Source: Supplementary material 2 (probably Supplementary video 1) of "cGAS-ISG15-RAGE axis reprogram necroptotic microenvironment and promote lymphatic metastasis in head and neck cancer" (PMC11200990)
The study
The authors induce necroptosis, a regulated form of necrotic cell death, in human head and neck squamous carcinoma cells and study which proteins the dying cells make and release, and how these affect neighbouring tumour cells. ISG15 is a small ubiquitin-like protein encoded by an interferon-stimulated gene.

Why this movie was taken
To follow ISG15 in living cells. SCC25 cells stably carry a lentiviral ISG15 promoter (with its interferon-sensitive response element) driving an mCherry-ISG15 fusion protein; mCherry fluorescence reports that fusion protein. Cells are treated with TSZ (TNF-α, Smac mimetic and the caspase inhibitor zVAD-fmk) to induce necroptosis and imaged continuously on an Operetta CLS system for morphology and mCherry. The frames supplied show a single panel of transmitted-light-like grey image, with no labels, clock or scale bar. Frame interval, duration and scale are not given. A second video has the same caption; how the two differ is not stated. The caption cites Figure 6J, but the matching panel appears to be 6L.

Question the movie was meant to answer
How do cell shape and the mCherry-ISG15 signal change, if at all, during TSZ treatment, and when and where?

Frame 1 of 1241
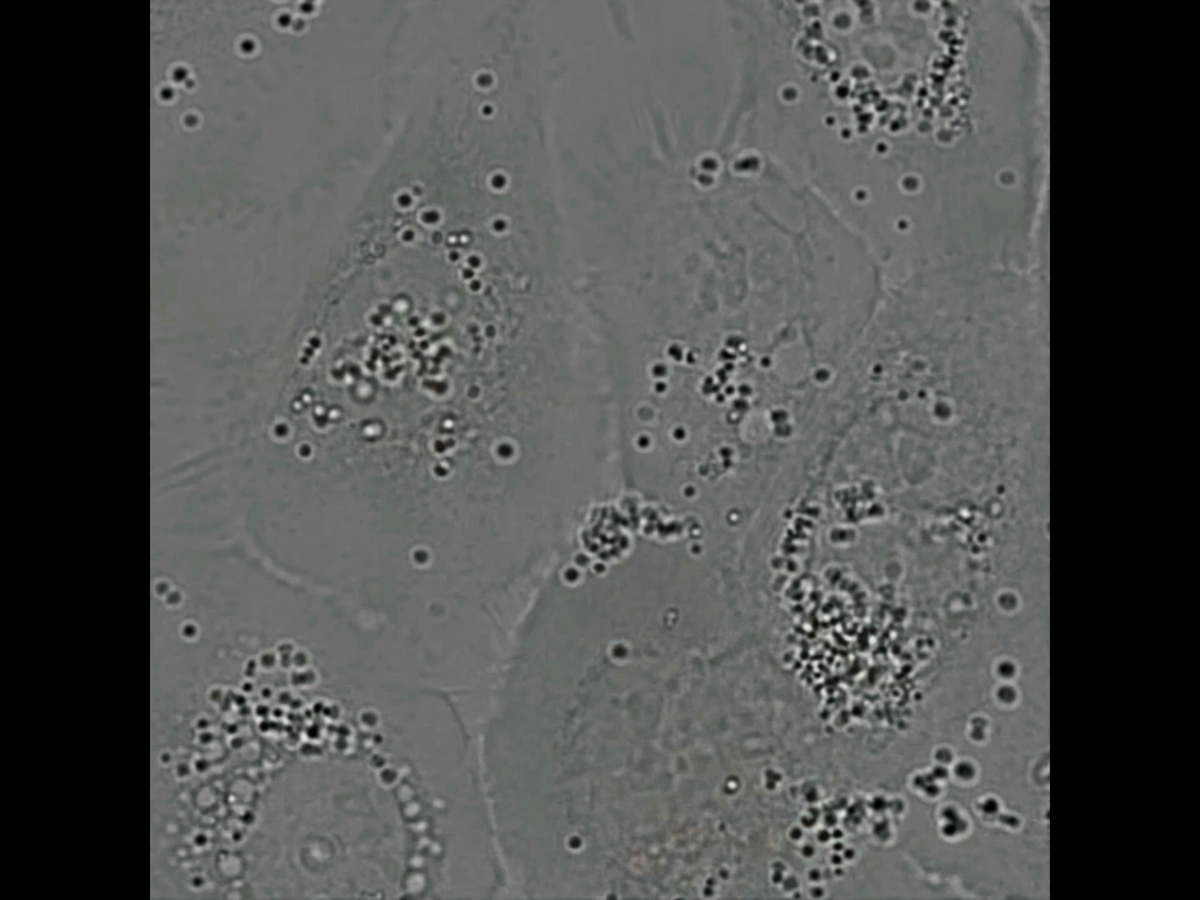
These SCC25 squamous carcinoma cells are a reporter system for necroptosis. From other work, TNF-α engages its receptor, the Smac mimetic removes the cIAPs that favour survival signalling, and zVAD blocks caspase-8, so RIPK1 and RIPK3 can assemble and phosphorylate MLKL, which permeabilises the plasma membrane. The same stimulation can induce interferon and NF-κB programmes. The integrated ISG15 promoter should answer interferon signalling by making mCherry-ISG15, so the experiment asks whether a cell still transcribes and translates this protein before its membrane fails.

At this point the cells look alive and well attached. They lie flat and broadly spread, meeting along thin, continuous borders, and I see no rounding, ballooning or blebs. The lower-left cell has a smooth, round nucleus with a distinct nucleolus, and its vesicles gather around the nuclear envelope. Several neighbours also pack dense granules beside the nucleus, probably lipid droplets and endolysosomes; without markers they cannot be told apart, and they may reflect stress or simply these cells' normal state. No cell shows convincing mCherry-ISG15; a trace of tint over the granular cytoplasm of the lower central cell is too weak to call expression. The frame does not show how long TSZ has been present, so this is a working baseline, not necessarily an untreated one.

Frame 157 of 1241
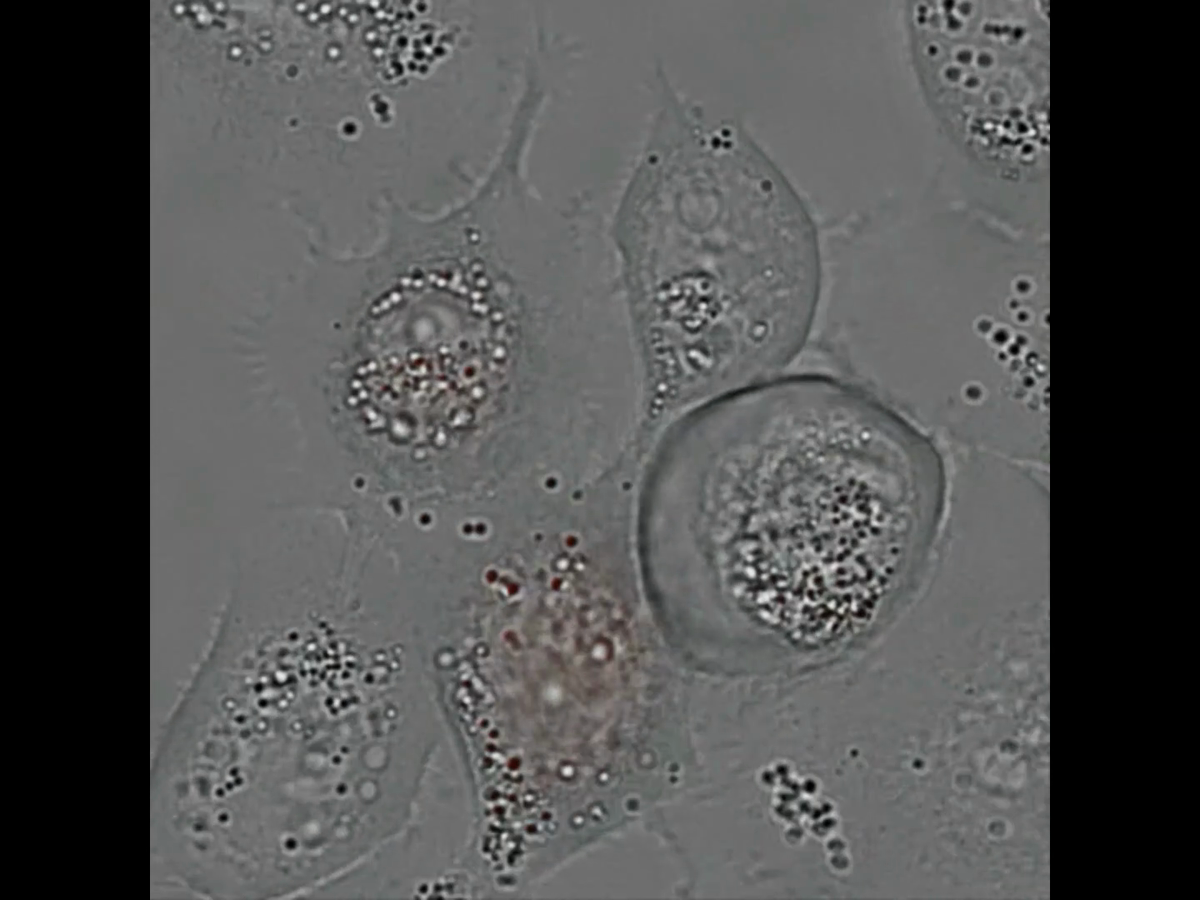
The monolayer is losing its spread shape while all the cells still look intact, and one cell is now convincingly building up mCherry-ISG15. Its signal, near background midway, then strengthens steadily across the cell body of the lower central cell, with brighter granules, so the trace I dismissed may have been real but low expression. The gain suggests that it can still transcribe and translate. The upper-left cell shows only spots among its juxtanuclear granules, perhaps fusion protein in lysosomes, where mCherry resists degradation, or autofluorescence.

The right-hand cell contracts progressively into a dome, its organelles packed inside a broad, clear rim. Its upper neighbour narrows to a smooth spindle, and the upper-left cell retracts to a tapered tail. Loss of adhesion and actomyosin tension probably drive this, as an early TSZ effect; mitotic rounding is possible in the right-hand cell, though no division is visible. This cell has little lasting signal, so shape change and reporter induction are not tightly coupled. No membrane rupture is evident.

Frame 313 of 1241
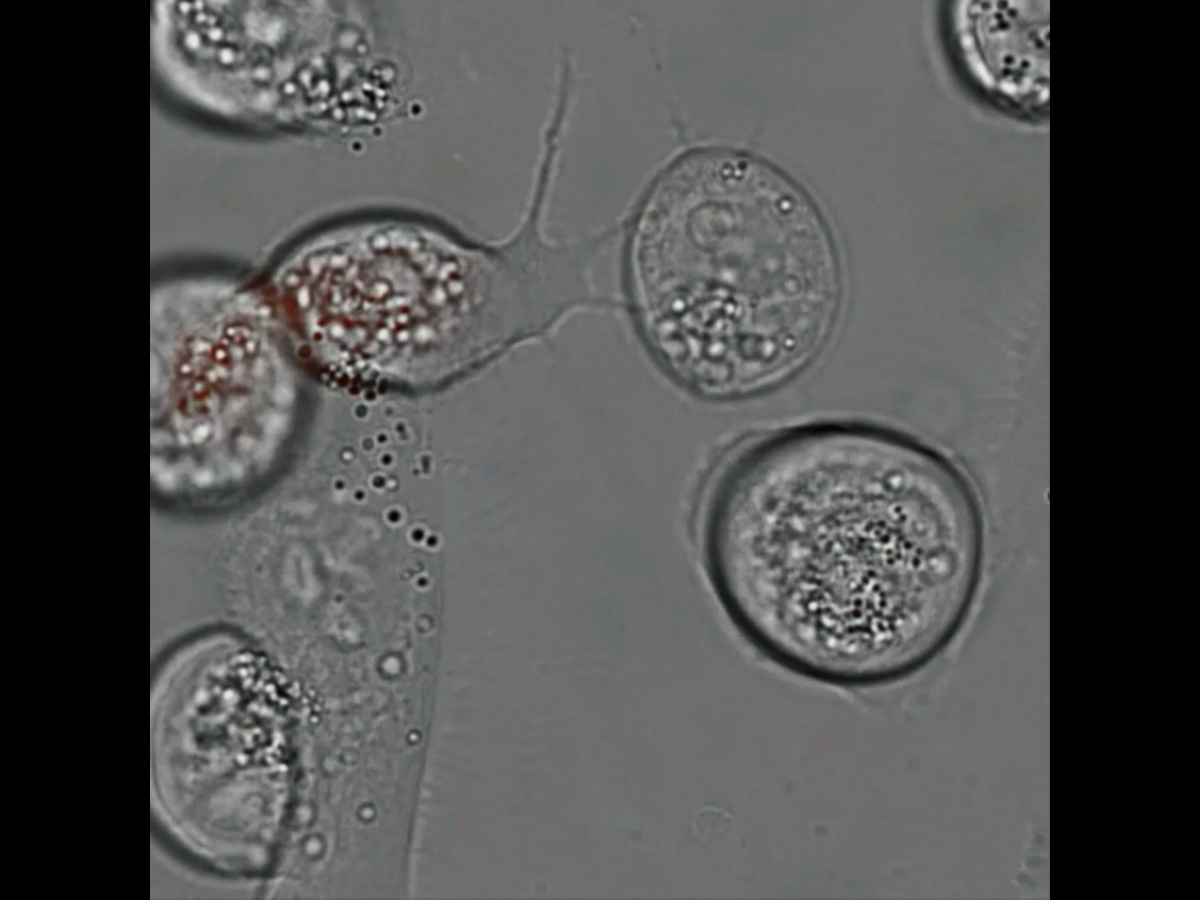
The cells are giving up adhesion one after another, yet still hold together as bodies: a shared rounding programme, probably loss of focal adhesions under cortical tension, that precedes any visible rupture. The reporter-positive cell goes first and fastest, pulling into a triangle and then a sphere before shifting against its upper-left neighbour. That neighbour, the lower-left cell and the former spindle follow more slowly. The right-hand dome becomes a near-sphere without dividing, which makes mitotic rounding less likely. One thin cell stays spread beneath the others as it shifts left, trailing retraction fibres, so the response is not synchronous.

mCherry-ISG15 now appears in two cells. The upper-left cell gains signal through its granular cytoplasm, suggesting new fusion protein, though rounding also thickens the light path. The first cell loses much of its diffuse signal and keeps a granular cluster; leakage, lysosomal uptake or defocus could explain this. The contact-edge signal may be overlap. The dark-rimmed right-hand cell still rounds without clear reporter.

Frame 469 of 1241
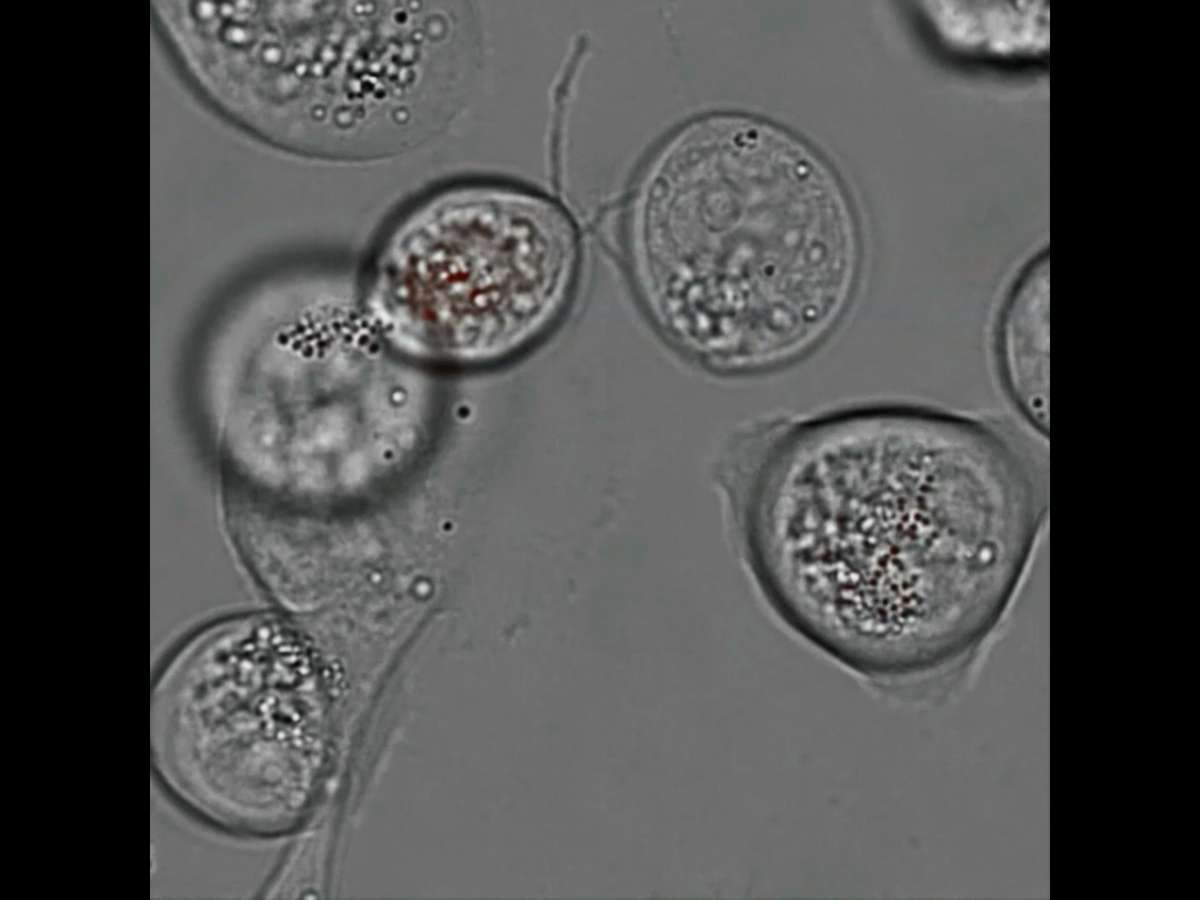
The cells are now diverging: some keep detaching while others show signs of renewed spreading or swelling, and none visibly bursts. The upper-left reporter cell pulls in its broad sheet, leaving retraction fibres and a thin tether to its pale neighbour, yet keeps granular mCherry-ISG15 throughout, so it still retains fusion protein. The first reporter cell loses its visible signal as it blurs, probably lifting away from the focal plane; this favours defocus, though leakage or degradation remains possible. The dark droplets beside it gather into a cluster and their tint fades, consistent with overlap with its signal rather than cargo transfer.

The right-hand cell gains faint mCherry spots among its granules, possibly late induction or lysosomal autofluorescence, while thin skirts project from its angular edge, suggesting residual or renewed adhesion. The cell at the upper-left margin quickly replaces its steep rim with a broad, smooth, clear one. That could be early necroptotic ballooning or re-spreading; rounding is therefore not a one-way step to rupture. The thin cell beneath keeps narrowing.

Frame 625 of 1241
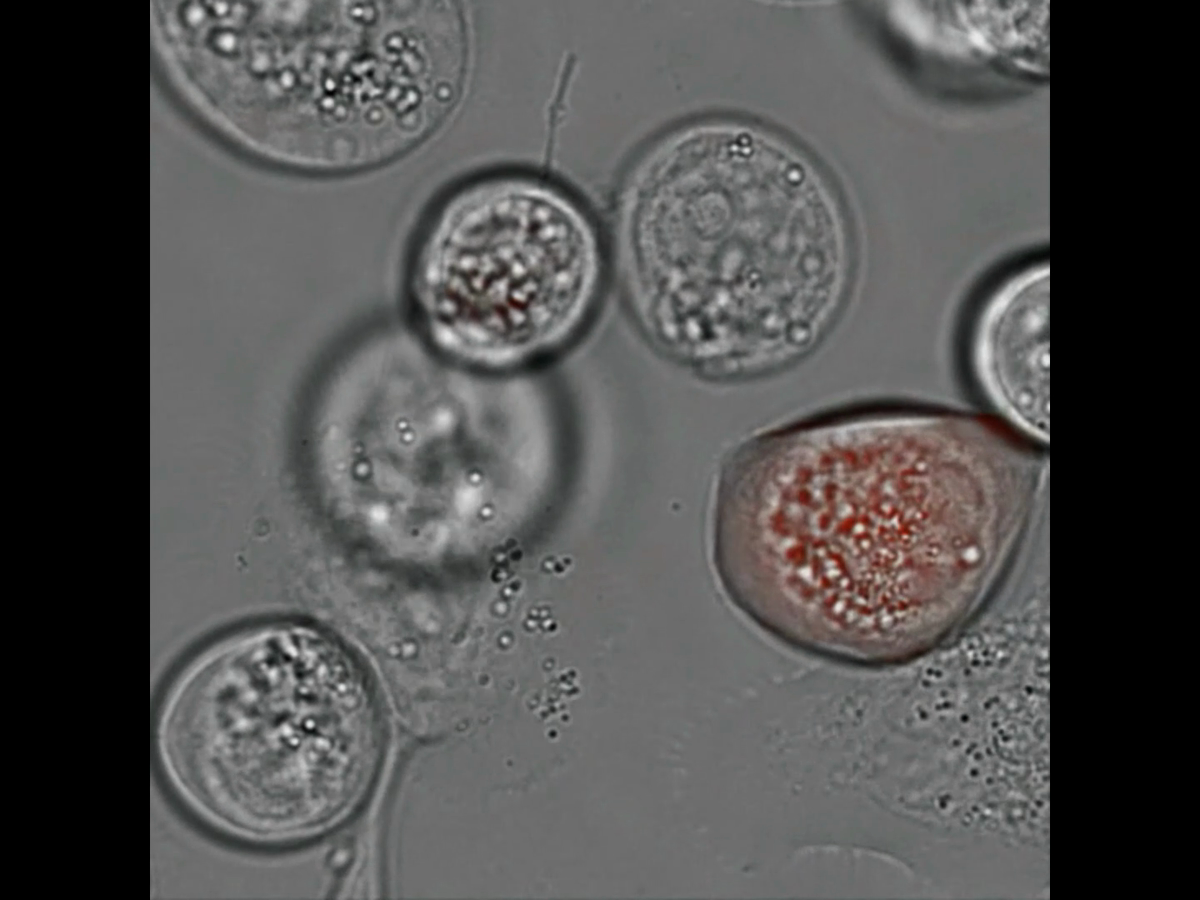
The right-hand cell is now strongly building up mCherry-ISG15 long after it rounded, so contraction does not end its capacity to make protein. Its signal rises steadily, first among the granules, then through the clear cytoplasmic rim, while its thin skirts are drawn in and its outline changes too little for thickness alone to explain the gain. The faint spots I noted earlier were therefore probably early induction, not just autofluorescence. A retained diffuse signal argues against a large membrane breach so far.

The upper-left reporter cell instead shrinks into a smaller sphere as its signal dims and confines to one side; degradation, slow leakage, bleaching or defocus could contribute. The first reporter cell stays blurred and negative. The dark droplets drift apart from it and scatter over and beyond the thin cell, which loses its crisp margin; that cell may be flattening or breaking down.

A reporter-negative, flat cell enters beside the bright one, fringed with fine fibres, so some cells remain attached and motile.

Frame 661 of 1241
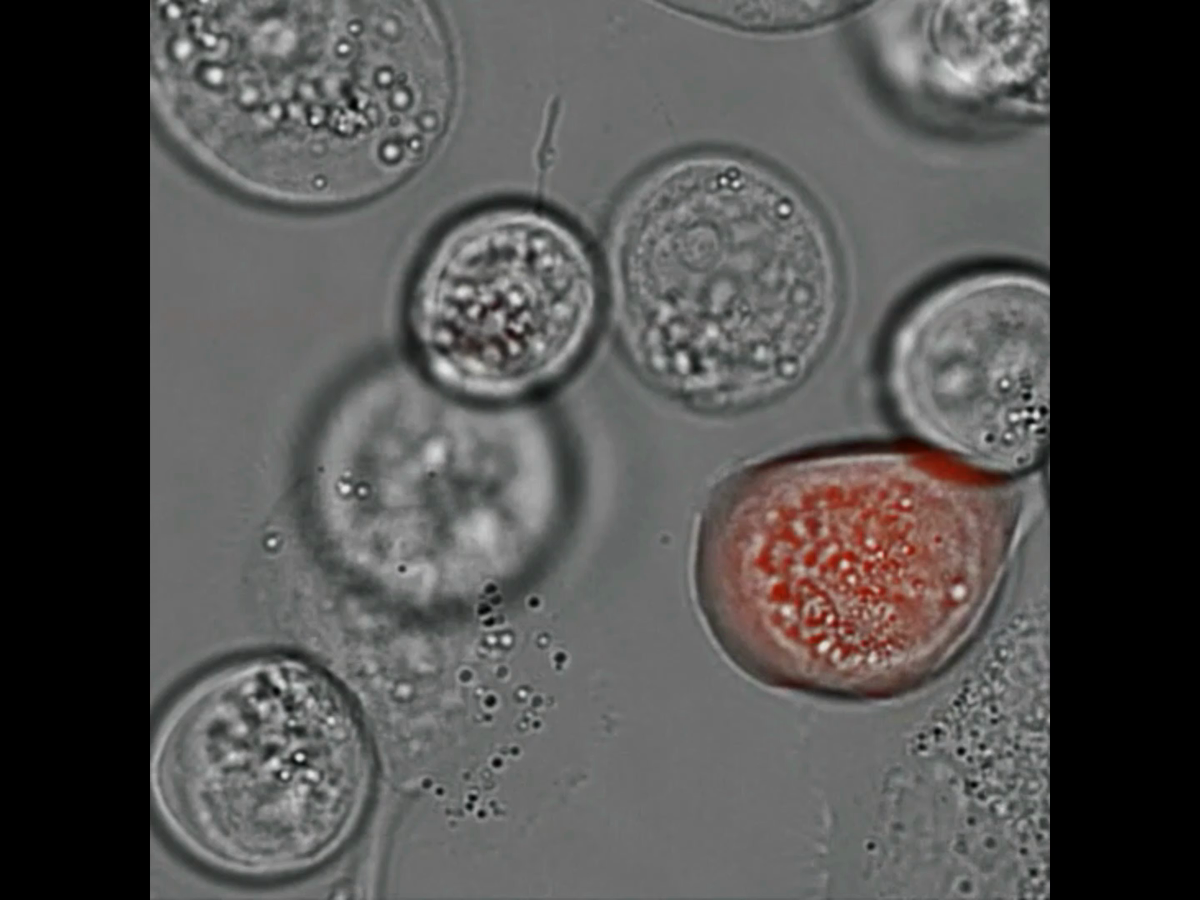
The right-hand cell keeps accumulating mCherry-ISG15 and still retains it: the signal rises gradually through the cytoplasm, rim and paler nuclear region while its outline barely changes. Continued synthesis outpacing loss is the likeliest reason, although chromophore maturation adds delay. The pattern follows dark organelles and the dark edge of its reporter-negative neighbour, so my earlier granules-first reading may partly reflect the overlay, with a largely diffuse protein showing best over dark structures.

The upper-left reporter cell dims further at nearly constant size, so rounding no longer explains the change; turnover, bleaching or slow leakage remain possible. Expression is therefore staggered between cells.

The flat cell beside the bright one draws in part of its thin sheet, leaving short retraction fibres. Beneath the blurred sphere, sharply focused droplets keep rearranging, probably within the thin adherent cell, which weakens my suggestion that it was breaking down. The pale and lower-left cells stay rounded and intact; none ruptures.

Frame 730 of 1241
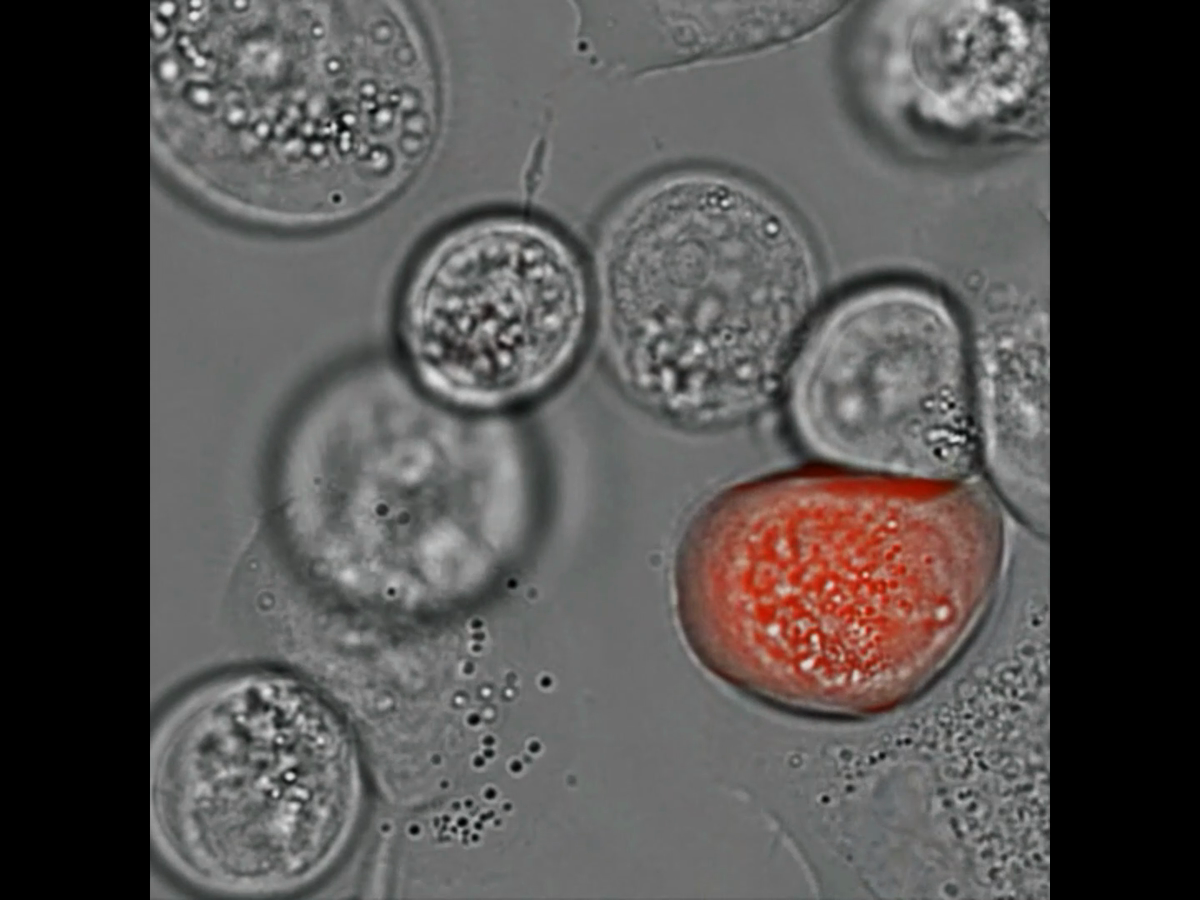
The right-hand cell is still adding mCherry-ISG15 faster than it loses it: diffuse signal climbs steadily through its cytoplasm while its size barely changes, so its membrane probably still holds back a protein of this size. Its rounded, reporter-negative neighbour slides across its top as another cell crowds in from behind, and all three flatten along their contacts. The neighbour's interior stays negative. The bright contact band lengthens with this moving edge, and a second forms briefly where the incoming cell touches, which supports overlay on dark rims over local enrichment or transfer.

The flat cell below re-extends a smooth, thin lamella early on, after its last retraction, and the cell at the upper margin thins into an angular sheet. Some cells therefore keep actin-driven spreading, perhaps because TSZ sensitivity varies. The upper-left reporter cell dims a little further, keeping only a few granular spots, without swelling. None visibly ruptures.

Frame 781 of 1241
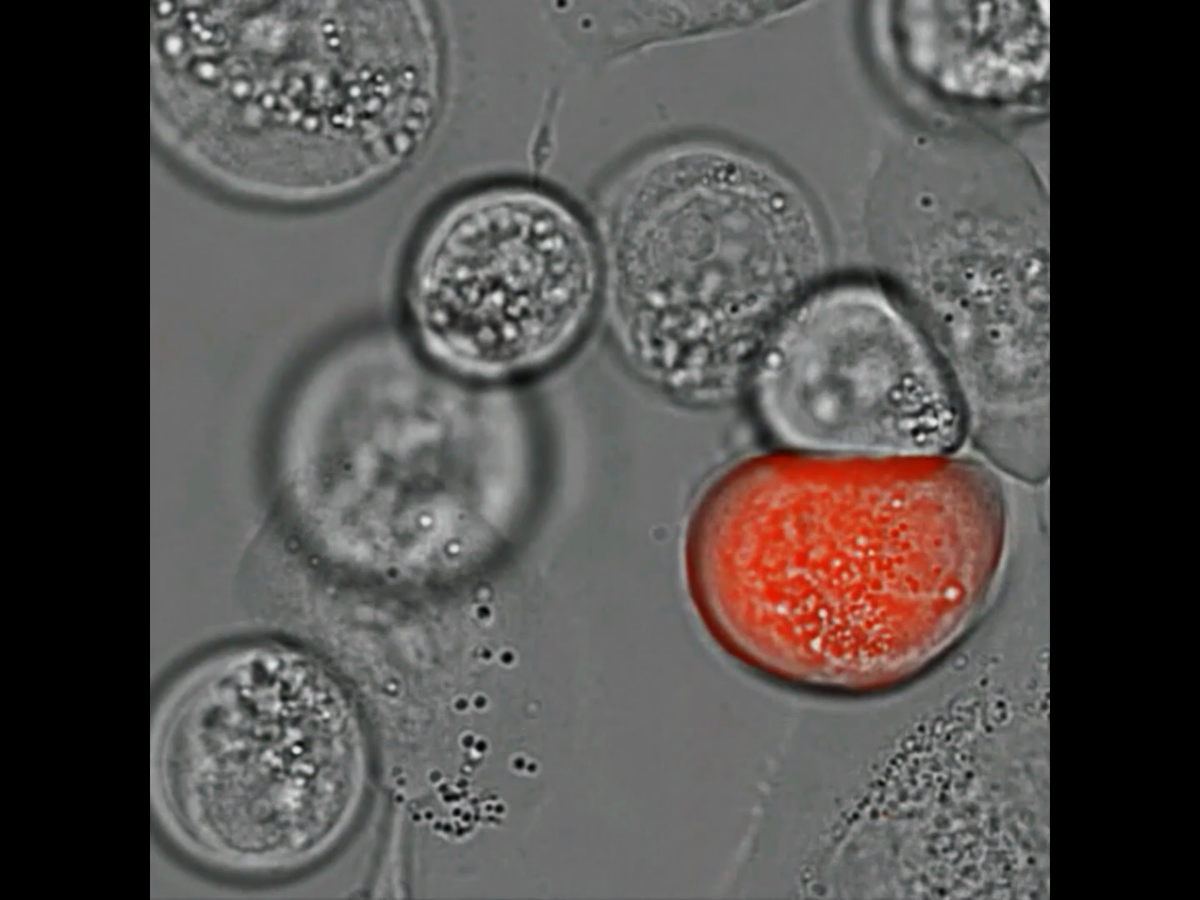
The right-hand cell keeps accumulating mCherry-ISG15 while becoming rounder and slightly more compact, so synthesis and maturation probably still outpace loss. The signal rises gradually and now reaches the outer rim on most sides; a thicker light path may add a little. The cell shows no swelling or sudden loss of diffuse protein, so a large MLKL-type breach is unlikely yet. The contact band stays on the reporter cell's side and its neighbour remains negative, which again argues against transfer.

The flat cell below withdraws from the reporter cell, pulling back its lamella and leaving a thin, beaded retraction fibre. As that contact opens, the reporter cell's straight lower flank curves, suggesting that adhesion or crowding had been holding it angular. The incoming cell meanwhile spreads a thin sheet behind the negative neighbour, which becomes more triangular, so motility persists locally. The upper-left reporter cell loses nearly all its remaining spots without changing size. None visibly ruptures.

